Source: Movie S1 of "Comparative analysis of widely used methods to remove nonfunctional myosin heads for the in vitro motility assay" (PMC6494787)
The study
The authors use purified rabbit skeletal muscle proteins in a cell-free in vitro motility assay. Heavy meromyosin (HMM, a myosin motor fragment) is adsorbed to a surface and fluorescent actin filaments are added with MgATP. They compare two ways of dealing with ATP-insensitive "dead" heads: affinity purification (pelleting them with actin) and non-fluorescent blocking actin.

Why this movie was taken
It is the untreated reference, with HMM not affinity purified and no blocking actin. HMM is on glass silanized with trimethylchlorosilane (TMCS). The bright objects are rhodamine-phalloidin-labelled actin filaments; HMM is not labelled. Assay solution contains 1 mM MgATP and methylcellulose; 28.2 °C. Single grey-scale fluorescence panel, 100 frames, stated frame rate 4.98 frames per second (about 0.2 s per frame, about 20 s in all if this is also the recording rate). Field of view 133.3 x 133.3 µm (about 0.26 µm per pixel); no printed clock or scale bar.

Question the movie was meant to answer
How do actin filaments behave on this untreated HMM surface: what share of them move, and how fast?

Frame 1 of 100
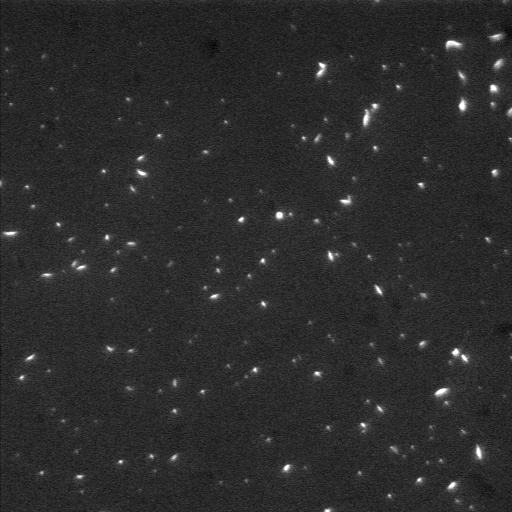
The system is muscle contraction reduced to its two main proteins: HMM motors held on TMCS-treated glass, and actin filaments lying over them, made visible by rhodamine-phalloidin. Each working HMM head binds actin, releases phosphate and ADP as it strokes, then takes up a new ATP and lets go. Many unsynchronised heads doing this slide a filament with its pointed end leading, because actin is polar. At 1 mM MgATP the rigor state should be brief, while methylcellulose limits sideways diffusion of filaments away from the surface. A dead head binds actin but does not let go with ATP, so it acts as a tether. In other motility assays such heads stall filaments, slow them, or help motors snap them. With neither affinity purification nor blocking actin, this surface should carry its full share.

Here the actin is already mostly short: many filaments are spots near the optical limit, the clearer rods are about 2-4 µm, and a few are bent or V-shaped. That would fit fragmentation by motors pulling against tethers, but shearing during handling could also shorten them, and the bends may be crossing or neighbouring filaments. One frame cannot separate sliding from stalled filaments; displacement in later frames will.

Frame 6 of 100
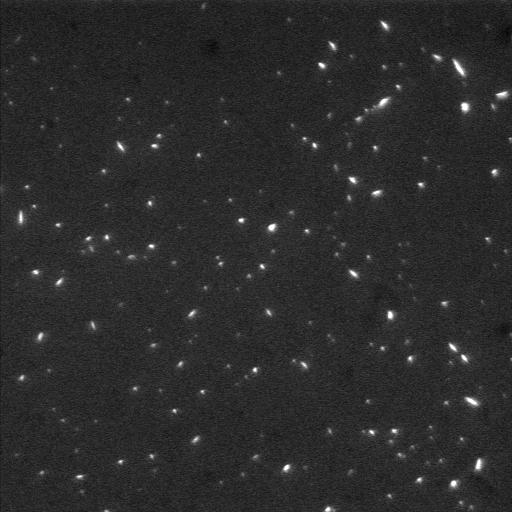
Active HMM heads slide about a third of the filaments, while the rest stay held among them: of roughly 150 that can be followed, about 50 travel more than 1.5 µm in this 1 s. Most movers cover 5-9 µm, or 5-9 µm/s at the stated rate. Their steady, one-way progress is what cycling motors pulling polar actin should produce, not diffusion. A long filament near the upper right runs around a hook and straightens as its rear follows the tip, so that bend was a turning path; the front is probably steered by whichever head it binds next.

Size matters: most of the brightest, longest filaments slide, but few of the dim, short ones do. A short filament meets fewer heads, so one tether or a gap between active heads could stop it; dead heads or non-specific sticking would look the same.

In the upper right, a bright compact filament stays in place yet turns on the spot, always in the same sense, so heads still drive it; its front is probably caught or curled into a tight circle.

Two tight groups separate. In one, a rod and a small spot leave in opposite directions, which favours filaments passing over freshly cut pieces; in the V-shaped pair, one leaves and the other stays.

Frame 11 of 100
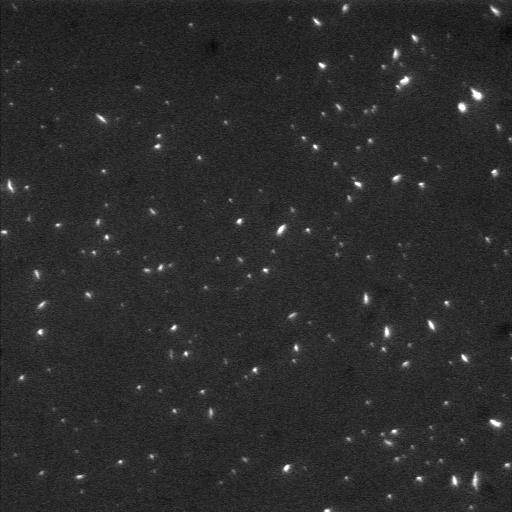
HMM keeps the brighter free filaments at about 6-9 µm/s, so the speed of the movers has not changed, but individual filaments now switch state. One short filament right of centre in the upper half brakes from about 6 µm/s within 0.4 s, covering under 2 µm, then stays put for the rest of the interval. Another, right of centre lower down, barely moves for 0.6 s while compact, then stretches into a rod and slides off at 7-9 µm/s. Capture by a dead head, then release or a tight turn, would explain these; non-specific sticking remains possible.

Two bright compact filaments, in the upper and lower right, stay in place but keep turning on the spot in a steady sense. Their heads are therefore still working, against a front that is caught or circling.

Length alone does not decide who moves: of two similar rods lying together at the lower right, one leaves at about 8 µm/s and the other stays. In the upper right, a filament slides over a stationary spot that reappears in place, so working heads lie close to held actin. The long filament nearby shortens and brightens at the end, probably its front turning or snagging while heads push the rear forward.

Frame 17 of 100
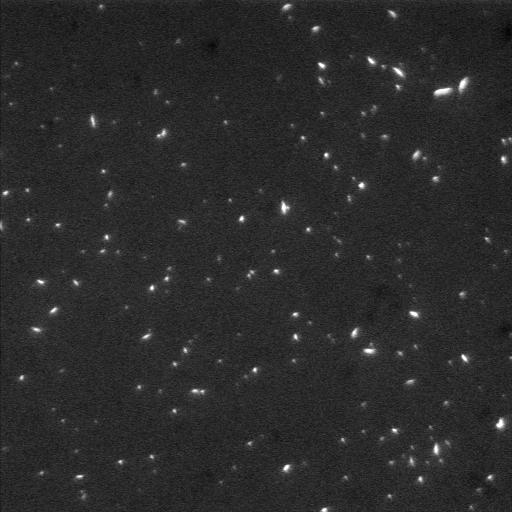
HMM is now restarting several bright filaments that had paused in a compact shape, so a paused filament on this surface is not necessarily lost. The compact upper-right filament that had been turning on the spot unrolls after about 2.4 s in all and leaves as a rod. It does so just as its long neighbour slides across it; they appear joined for a moment, then both separate, most simply a crossing. The contact may have helped free it, but only the timing suggests this.

Three others, one in the upper right, one near the centre and one in the upper part, wait for only a few tenths of a second, stretch into rods and slide away, two of them reaching 8-10 µm/s. That supports a front turning or snagging while heads drive the rear: dead-head capture followed by release would fit, but so would a tight turn with no tether.

At the lower right, two nearly parallel filaments slide in opposite directions, as expected if actin polarity, not motor layout, sets direction. Free sliding of the brighter filaments remains about 8 µm/s, while many dim spots and some bright rods stay fixed.

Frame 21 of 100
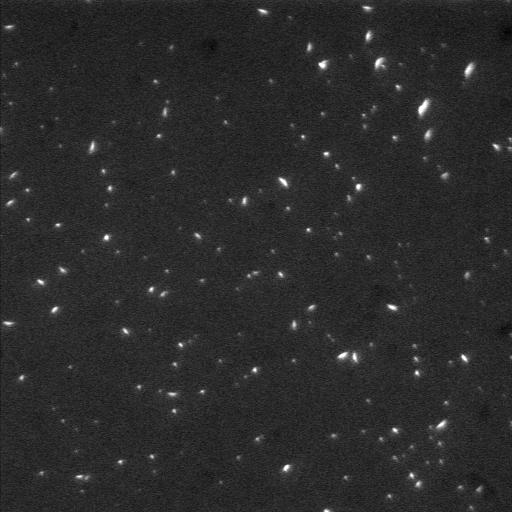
HMM keeps the brighter free filaments sliding at about 8-9 µm/s, and meetings between filaments have different outcomes. Right of centre in the lower half, two rods cross almost at right angles, merge for about 0.2-0.4 s and separate at full speed, so actin lying across the path need not stop sliding. In the upper part, a short filament instead runs onto a held one and the pair stays put for about 0.4 s, perhaps caught at the same site or briefly overlapping in a turn.

Near the centre, a filament bows into a crescent, straightens and leaves at about 8-10 µm/s; a small spot remains where its tail had been. That spot is a short filament that had already settled there before the longer one slid over it, so nothing was torn off: sliding actin simply covered held actin and passed on.

In the upper right, another filament's front slows and its body curls into an arc over a held dim spot, a clear sign of heads driving the rear into a turning or pinned front. Several bright rods remain held.

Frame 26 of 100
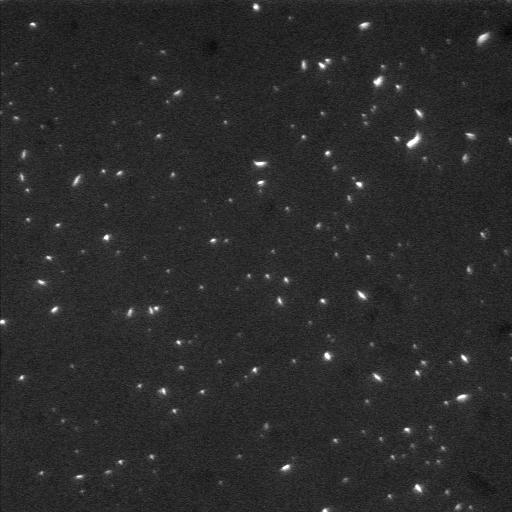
HMM keeps its brighter free filaments at about 7-9 µm/s, while turning and snagging stop others for tenths of a second. In the upper right, the long filament and a shorter neighbour slide past each other in opposite directions, side by side, and neither stops; motors can evidently drive antiparallel filaments through almost the same strip of surface.

The curled filament near them straightens, advances about 4 µm, then bunches up again for the last 0.4 s. The dim spot it uncovers is held actin that lay there before the filament arrived, so the curl was not broken; it may mark a place that catches actin. Near the top edge, another filament bunches for about 0.4 s and then re-extends in a new direction, so at least some compact pauses are probably sharp turns rather than dead-head capture.

The short filament that ran onto a held one still has not left after a further second, which makes a mere crossing unlikely. In the lower half, two touching rods part: one slides off at about 8 µm/s, while the other slows and compacts. Several bright rods remain fixed.

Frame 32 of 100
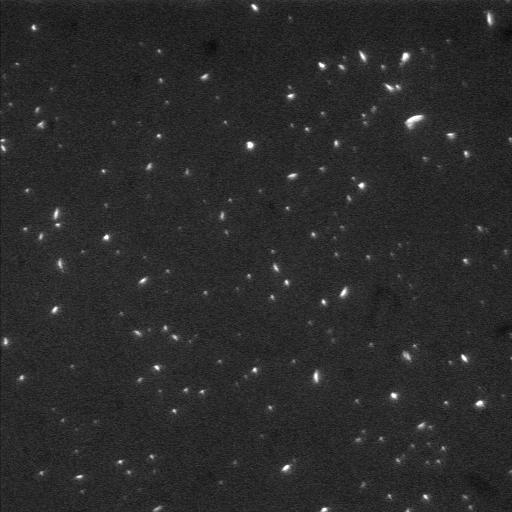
HMM sets free again two filaments that had been held up, so holding here is often reversible. In the upper part, one of a close pair, the short filament that had run onto a held one, stays for another 0.6 s and then leaves at about 6 µm/s while its partner remains. This favours a temporary snag, perhaps one dead head or a crossing contact that gave way. In the lower half, a compact filament waits about 0.4 s, stretches and slides off at 8-9 µm/s.

Near the centre, a crescent-shaped filament straightens, then gathers into a round spot and stalls for the last 0.4 s: motors probably keep pushing its rear into a caught or sharply curling front. A rod right of centre also shortens, but re-extends on a new heading, as a turn would.

The long upper-right filament bunches against a dim short filament that had been held there, then unbunches and bends into an arc; the short one is no longer at its place, so it was probably freed and is moving along under or beside the long one. Free bright filaments keep about 7-9 µm/s, and several bright rods have still not moved, perhaps because more tethers hold them.

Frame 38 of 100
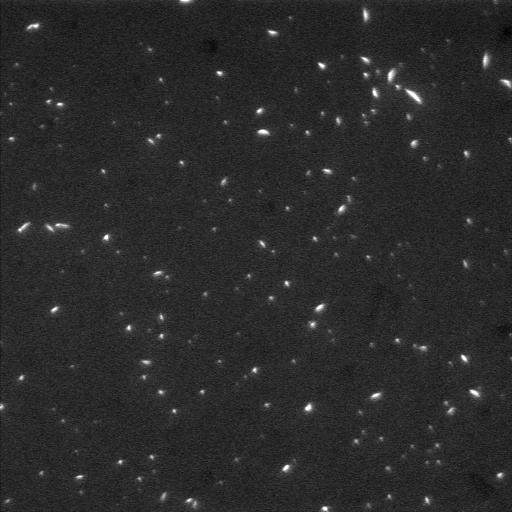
HMM now restarts three bright, compact filaments, which strengthens the view that many holds here last only about a second. The rounded filament near the centre stays put for another 0.4 s, about 0.8 s in all, turning on the spot, then stretches and leaves as a rod at about 8 µm/s. Two more at the lower right wait 0.4-0.6 and 0.8 s before doing the same. A tether letting go or a curled front finding a new heading would each fit.

The long upper-right filament shows that bunching need not mean arrest: it folds, swings through more than 90° and straightens while still progressing. A dim piece appears behind it, pauses, then slides after it. This is most likely the short filament that merged with it about 1 s earlier and is now left behind; a tail snapped off by bending strain is possible but not needed.

Free bright filaments keep about 6-9 µm/s. Several bright rods and many dim spots still do not move, so a longer-held population, perhaps with several tethers, persists beside the briefly paused one.

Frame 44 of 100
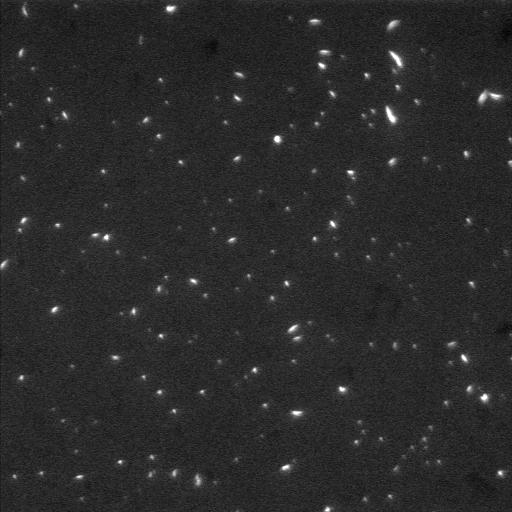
HMM moves the brighter free filaments at about 7-9 µm/s, still alternating with brief holds. Two compact filaments restart: one lower-centre filament hardly moves for about 0.8 s before extending and leaving; another, right of centre in the upper half, creeps at 2-3 µm/s, then stretches and reaches full speed. Conversely, a crescent in the upper centre slides about 4 µm, rounds up and stalls while turning on the spot, probably because heads keep driving its rear into a caught or curling front. A bright filament at the lower right rounds up in the same way.

At the left, a rod slides on at 7-8 µm/s and leaves a fixed spot behind. The spot is a short filament that had slid in and stopped there shortly before, so the rod passed over it and was not cut. Close by, other rods slide past a spot held since the start.

In the upper right, two filaments converge and slide on as one apparent rod, probably end to end or overlapping. Near the right edge, another pair merges, slows for about 0.4 s, then begins to separate. Several bright rods remain fixed.

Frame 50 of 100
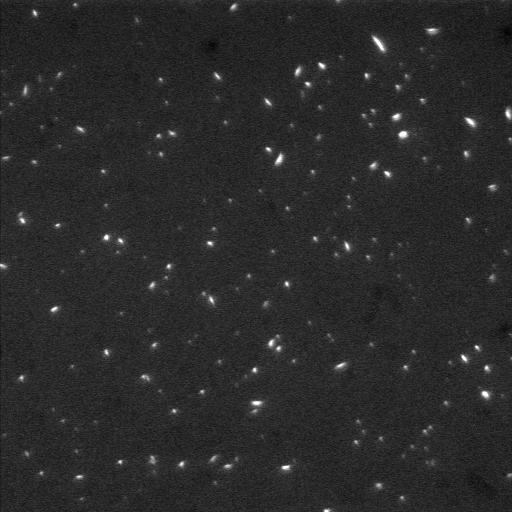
HMM keeps free filaments at about 8-9 µm/s, and the new information is mostly about how joined filaments part. In the upper right, the pair that had looked like one rod bunches up, then separates into two: one turns away slowly, the other compacts and stalls for about 0.4 s. Temporary overlap therefore fits better than lasting end-to-end joining, although a break is also possible. The pair near the right edge separates too; both filaments turn and neither is lost.

At the left, a short filament slides onto a held one, merges with it for about 0.2-0.4 s and emerges on the far side, so held actin is not necessarily a barrier.

The rounded filament in the upper centre waits another 0.4-0.6 s, then stretches and reaches about 8 µm/s. The long filament near the top bunches for about 0.4 s and re-extends. Both fit a front caught or turning while heads push the rear. Several bright rods and many dim spots remain fixed.

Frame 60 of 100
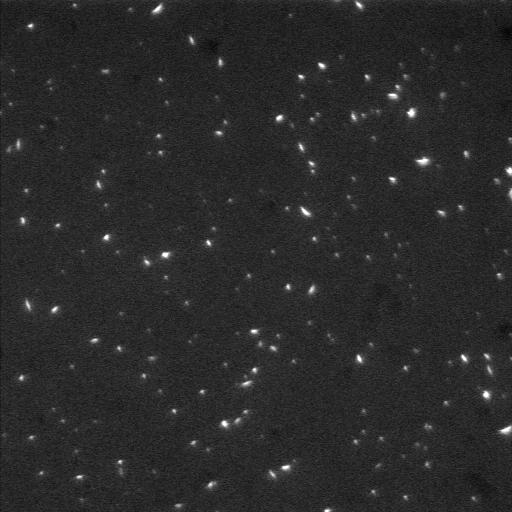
HMM both loses and regains filaments here, so the moving share reflects repeated exchange between sliding and held actin. Right of centre in the lower half, a rod moving at about 8 µm/s slows within 0.2-0.4 s, compacts and stays for about 1.4 s. Right of centre in the upper half, another bright filament advances about 2 µm, then holds for about 1.6 s. At the lower right, the bright filament that rounded up at about 8 s is still there at the end, turning on the spot at about 3 µm/s, so its heads have worked without carrying it away for more than 3 s. In each case the front probably catches, on a dead head or a sticky patch, while heads push the rear up to it.

The pair that separated in the upper right goes the other way. The stalled member stretches after about 0.6 s and then leaves at about 7-9 µm/s; its partner stays bunched for about 1.2 s and then leaves on a new heading. A third filament slides up to that area and compacts in turn.

Near the right side, a filament merges with a slowly creeping one and emerges within about 0.6 s, probably a crossing. Free bright filaments keep about 7-10 µm/s, and several bright rods remain fixed.

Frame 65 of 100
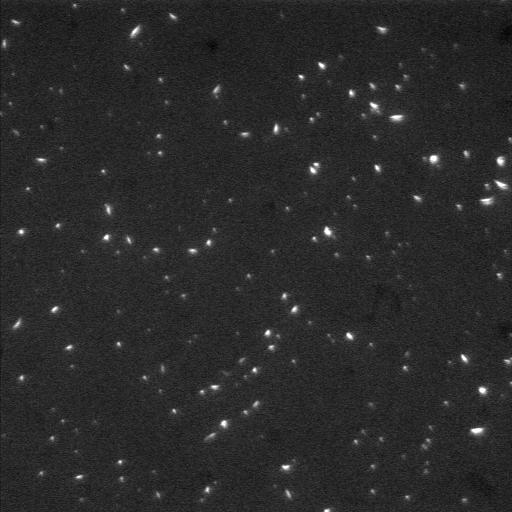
HMM is still exchanging filaments between sliding and holding, in both directions. Of the brighter filaments that were bunched, one in the upper centre waits another 0.6 s and then begins to stretch. One in the upper right unfolds over about 0.8 s and leaves at about 9 µm/s, and one right of centre in the lower half extends and reaches about 8 µm/s. Meanwhile the long filament in the upper right advances only 2-3 µm, gathers into a round spot and stays for the last 0.4-0.6 s, and another near the right edge compacts likewise. The long one keeps turning on the spot, so heads still drive its rear around a caught or curling front.

Left of centre, one apparent rod resolves into two filaments that part, one at about 7 µm/s and the other slowly the opposite way. They had been separate just before they overlapped, so this is two filaments passing, not one being cut; their opposite directions agree, because pieces of one straight filament would share polarity.

Free bright filaments hold about 7-9 µm/s, so the frequent holds have not slowed those that stay free. Several bright rods and many dim spots remain fixed.

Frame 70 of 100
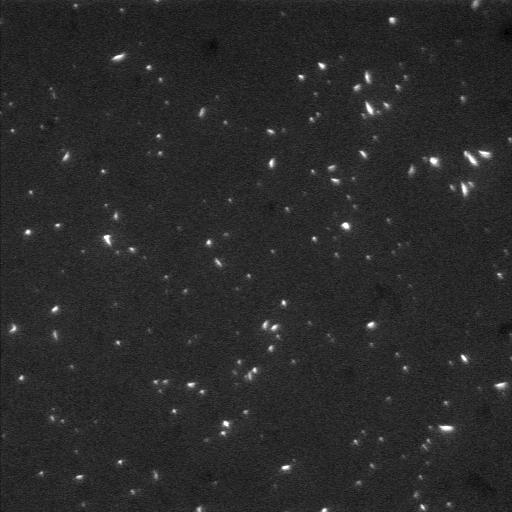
HMM frees several paused filaments over this second, but not all of them keep sliding. The bunched filament right of centre in the upper half stretches, advances 4-5 µm and rounds up again, so release can be followed quickly by another sharp turn or capture. The compact filament near the right edge waits about 0.4 s before moving off. At the lower right, the bright filament that had turned on the spot since about 8 s unrolls and slides away after nearly 5 s, so even a long hold can be undone. The long upper-right filament instead stays held for the whole second, turning on the spot in a steady sense without net advance, as expected if heads drive its rear around a caught or tightly curled front.

A close group in the upper centre opens into two rods sliding roughly the same way and leaves a fixed spot. Two filaments had slid in beside that held spot before, so the three objects that part are the three that met, and no filament need have been cut.

At the left, a sliding rod runs onto a held filament and merges with it; whether it is caught is unclear. Free sliding of bright filaments remains about 7-10 µm/s, while several bright rods and many dim spots stay fixed.

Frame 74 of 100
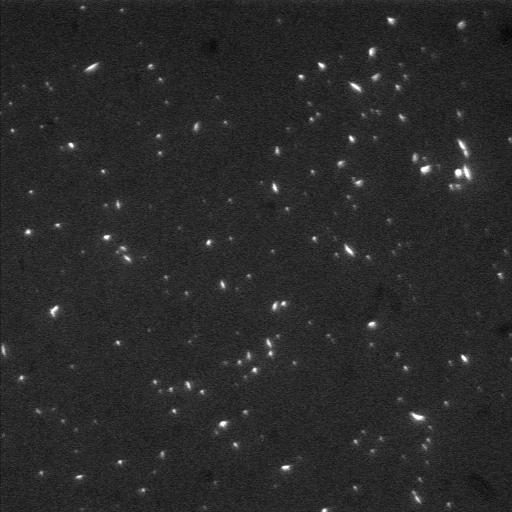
HMM frees both filaments flagged as held. The one right of centre in the upper half stretches almost at once and slides off at about 7-9 µm/s; the long upper-right filament waits about another 0.4 s, then advances about 3 µm while still bunched, so its hold of more than a second was also reversible.

At the left, a rod emerges from the held filament, probably the one whose fate was unclear, and leaves at about 9 µm/s past a small filament heading the other way. That contact was a crossing, not a capture. Further down the left side, another short filament slides onto a held one and has not yet emerged.

Near the right edge, two filaments meet in an L and part in nearly opposite directions, at least one after a sharp turn. A third slows from about 9 to 2-3 µm/s and rounds up beside them, its front probably caught or curling.

Free filaments keep about 7-10 µm/s, and several bright rods remain fixed.

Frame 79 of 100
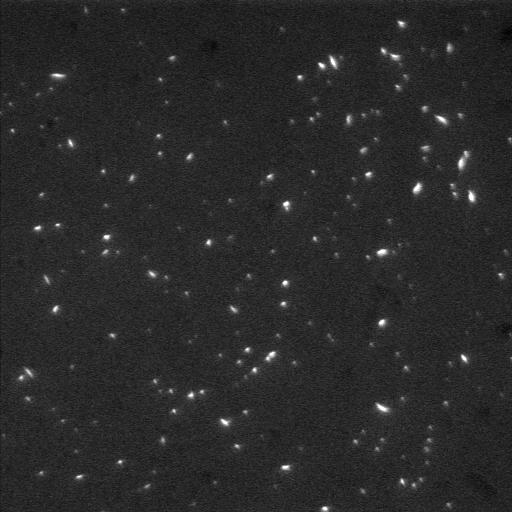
HMM resolves both cases left open in the last interval. On the left, the short filament emerges from the held one within about 0.2-0.4 s and leaves at about 8 µm/s, so that contact too was a crossing. In the upper right, the long filament stays bunched for another 0.2-0.4 s, stretches, and then reaches about 8 µm/s. The filament that had rounded up near the right edge waits about 0.4 s before extending and moving off.

Contact with held actin does not always end this way. Near the centre, a rod sliding at about 7 µm/s meets a fixed dim spot, compacts and almost stops for the last 0.4 s; its front may have caught on a dead head there, or may be turning sharply.

Right of centre, another rod bends through a turn and slides past a fixed spot without slowing, at about 8-9 µm/s, so turning alone need not cause a pause. Free filaments keep about 7-9 µm/s, and several bright rods remain fixed.

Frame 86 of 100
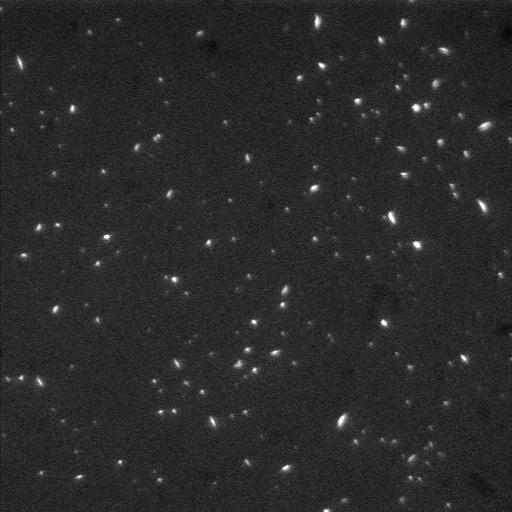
HMM settles the open case near the centre: the filament that had almost stopped at a fixed dim spot stretches within about 0.2-0.4 s and leaves at about 6-7 µm/s, while the spot stays behind. That hold lasted under a second, fitting either a single tether letting go or a sharp turn.

Held actin itself still stops little. Near the right edge a bright rod slides straight over a fixed spot at about 8 µm/s. Two others, in the upper right and left of centre, also pass a held spot but then round up just beyond it and stay for about 0.6 s. Such places may have more dead heads or stickier surface, although two cases could be chance.

A compact filament near the right edge stretches and departs after about 0.8-1 s, while a rod right of centre compacts for the last 0.2-0.4 s. Free filaments keep about 7-9 µm/s, and the same bright rods remain fixed.

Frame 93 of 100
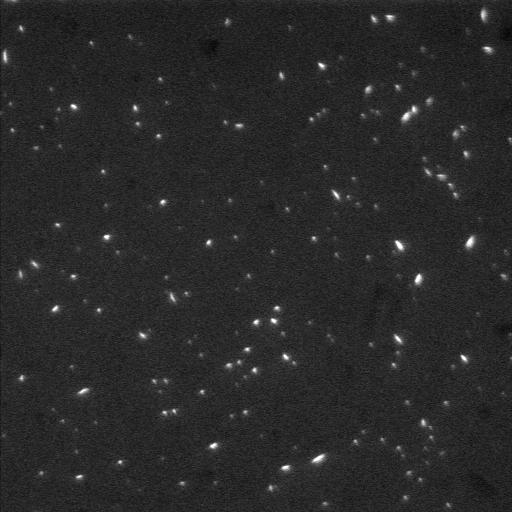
HMM frees the two filaments that had rounded up just past held spots. The one left of centre waits about 0.6-0.8 s more, then stretches and leaves. The bright upper-right one stays until another filament slides in at about 7 µm/s; the two merge, and within 0.4 s a bright rod emerges. It could be the newcomer passing through, but its brightness suggests the held filament left and the newcomer is still there. These spots may thus delay filaments without trapping them for long.

Right of centre, a compact filament restarts after 0.2-0.4 s and reaches about 9 µm/s, while a rod near it brakes from about 10 µm/s almost to a stop. It is still rod-shaped after the first few tenths of a second, so whether its front, its rear or several points are held is open.

Near the right edge, a long filament slows to about 4-5 µm/s while turning, then regains 8-9 µm/s, a slowdown needing no dead head. Several bright rods remain fixed.

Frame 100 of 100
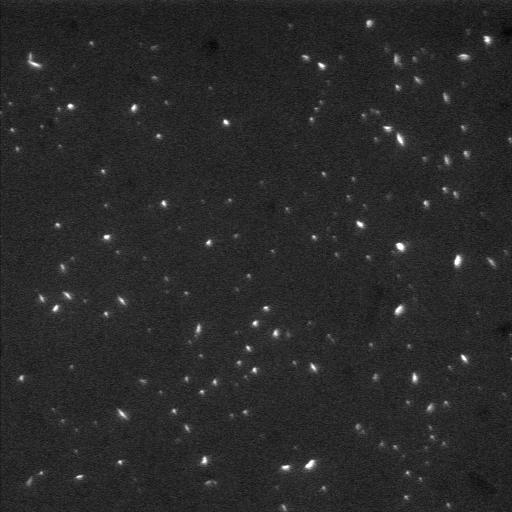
HMM ends the movie doing what it did at the start: bright free filaments slide at about 7-9 µm/s amid repeated holds. In the upper right, the presumed newcomer also leaves its spot, so neither filament was trapped. The leader then slows and rounds up; its follower catches it, they merge for about 0.2 s, and two filaments part on diverging headings.

The rod that braked right of centre is still held, but has now rounded up and turns on the spot in a steady sense, so heads keep pushing it around a caught or curling front. A bright filament near the right edge drops from about 9 to 2 µm/s, and another compacts beside a held filament near the bottom, while a neighbour restarts after about 0.6 s.

Several bright rods and many dim spots remain fixed. In the last second about 44 of 145 followed filaments travel more than 1.5 µm, much as in the first second, and these are again mostly the brighter ones. Dead heads could explain both brief and lasting holds, but unlabelled HMM cannot show it; comparison with the treated surfaces is needed.

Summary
HMM heads on TMCS-treated glass bind actin, stroke, release with ATP and rebind. Many heads acting out of step slide each polar filament in one direction. Sliding is clear by frame 6 (about 1 s) and continues to frame 100 (about 20 s) with no visible run-down: at any time about a third of the filaments are sliding.

Sliding is repeatedly interrupted. Many bright filaments slow, round up and stall, usually for 0.4-2 s and in one case for nearly 5 s, then stretch into rods and leave. Most bright filaments held for a second or more keep turning on the spot, mainly in one sense, so their heads still work while the front is caught or circling. In contrast, many dim spots and several bright rods lie still from start to end. The surface therefore carries sliding, briefly paused and long-held actin, with exchange between states. Dead heads could cause both kinds of hold, but non-specific sticking, too few active heads and sharp turns remain alternatives. Filament breakage is not shown: the apparent breaks that could be traced back were filaments sliding over, or parting from, others already there.

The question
Moving share: about 30-35% of followed filaments travel more than 1.5 µm in a given second (52 of 147 at the start, 44 of 145 at the end). It depends strongly on size: about two-thirds or more of the brightest filaments move, but only about 10-15% of the dim ones. About 50 of some 160 objects in frame 1 have a counterpart in the same place in frame 100, so roughly a third are probably held throughout.

Speed: steadily sliding filaments have a median of about 7 µm/s (mostly 4-9), if 4.98 frames per second is the recording rate. Bright filaments run at 7-9 µm/s; dim ones at about 4-5 µm/s or less. Pauses lower a time-averaged speed.

Measured the same way, the paper's companion movies show about 94% moving at 6 µm/s after affinity purification, 93% at 10 µm/s with blocking actin, and nearly 90% at 6 µm/s with both, and there short filaments slide as fast as long ones. The untreated surface thus differs mainly in holding actin, not in a uniformly lower speed. This supports tethering by heads that the treatments remove or cover, but single movies cannot give its size, and blocking actin could also cover sticky glass.

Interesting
1. Rounded-up filaments turn on the spot. The clearest, in the upper right up to frame 13, steps about 105° per frame the same way every time; both senses occur, though at five frames per second true rate and sense are uncertain. Simulated actin pinned at one end on myosin also bends and rotates (PMC12056559), so a caught front is likely, but free tight circling is not excluded. Faster imaging with end-labelled actin would tell, and adding known amounts of inactivated heads should change how often it happens.

2. Short filaments are held more and slide more slowly here, but not on the treated surfaces. A short filament reaches few working heads, so one tether may stop it or a weak drag slow it. The size effect is clear; the cause is a guess. Varying HMM density and dead-head fraction separately would test it.

3. Long holds can begin during the movie. A bright filament at the left arrives and sits at one place from about frame 17 to frame 100, over 16 s. Yet the number held stays at about 95-106, so release roughly balances capture. Longer tracking would give both rates.

4. Filaments often cross held or oppositely moving actin at nearly full speed (about frames 26, 50, 79). Methylcellulose and flexible HMM may allow passage. The crossings are secure; the mechanism is a guess. Two-colour actin and varied methylcellulose would test it.

